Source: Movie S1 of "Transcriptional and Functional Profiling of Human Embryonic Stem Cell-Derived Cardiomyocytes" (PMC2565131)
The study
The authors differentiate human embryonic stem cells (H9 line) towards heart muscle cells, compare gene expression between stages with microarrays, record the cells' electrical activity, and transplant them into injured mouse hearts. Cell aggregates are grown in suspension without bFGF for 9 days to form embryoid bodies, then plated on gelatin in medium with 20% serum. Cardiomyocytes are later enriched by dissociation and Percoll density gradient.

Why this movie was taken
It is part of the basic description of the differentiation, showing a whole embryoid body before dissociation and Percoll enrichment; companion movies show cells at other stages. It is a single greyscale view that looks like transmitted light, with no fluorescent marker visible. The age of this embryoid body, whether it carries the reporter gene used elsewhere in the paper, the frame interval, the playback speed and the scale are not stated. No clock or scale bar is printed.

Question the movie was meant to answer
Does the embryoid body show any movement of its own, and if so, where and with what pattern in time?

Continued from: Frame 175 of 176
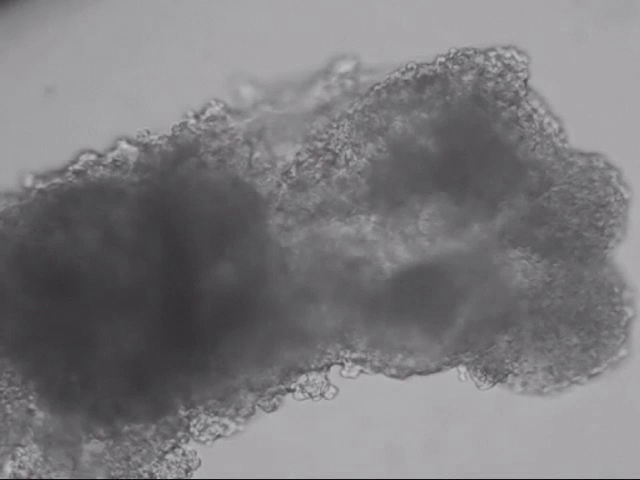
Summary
This embryoid body beats. Its lobed end contracts three times, starting at about frames 34, 92 and 150, while the thick mass and its fringe stay nearly still. In each beat the upper lobe's top border moves inward, its flank and dense patch slide toward the terminal lobes, the tissue around the cleft is compressed and the lower border cluster is pushed outward. The largest movement is only about half a percent of the field's width, which makes it easy to miss by eye. The contraction starts within two or three frames, peaks after about eight, is half relaxed by about sixteen and settles over another twenty or so, before a rest of about twenty frames. A faint settling in the first frames probably is the tail of an earlier beat. Regular, reversible movement is best explained by coupled cardiomyocytes that fire spontaneously and drag passive neighbours. From about frame 166 the whole body also shifts sideways, which is not contraction.

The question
Yes. The embryoid body moves by itself at its lobed end, in the upper lobe, around the cleft and along the adjoining lower border. The pattern is regular: both intervals between onsets are about 58 frames, and amplitude and direction barely differ among the three beats. Drift and camera shake move all regions equally, whereas here neighbouring regions move in different directions and the fringe hardly moves. Image coding refreshes every 24 frames, which does not match the beats. The three beats are not copies of the same frames. The unknown frame interval prevents giving a rate in beats per minute. Three beats are too few to measure variability, and without a marker or electrical recording the cardiac origin is inferred. The Percoll-purified cells and fetal cardiomyocytes in the companion movies also move rhythmically.

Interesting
First, the strongest apparent compression lies in the terminal lobes around the cleft and in the upper rim, while the dense patch slides as a unit. The shortening cells may therefore sit beside the patch, and density is a poor guide to where muscle is. Confidence is moderate, since tilting through focus can mimic compression. Displacement mapping at several focal planes followed by troponin and alpha-actinin staining would test it.

Second, the tissue between the dense patches is pulled apart in every beat, and the pale part of it and the lower lobe reach their peak five to ten frames after the upper flank. Passive, viscous tissue or late electrical activation could explain the lag. Confidence is high about the lag and low about its cause. In human iPS-derived cardiomyocyte sheets the order of contraction did not simply follow the order of excitation, and a passively stretched centre was suggested (PMC7511828). Simultaneous calcium or voltage imaging, with connexin-43 staining, would decide.

Third, contraction is quicker than relaxation, and the pause between beats is long. Single human iPS-derived cardiomyocytes show the same order, with relaxation longer than contraction and most of the cycle spent at rest in slow beaters (PMC3984432). Here calcium removal and recoil of passive tissue may both set the slow tail. Confidence is high about the asymmetry and low about the split. Calcium imaging during partial SERCA inhibition, compared with recoil after contraction is blocked, would separate them.

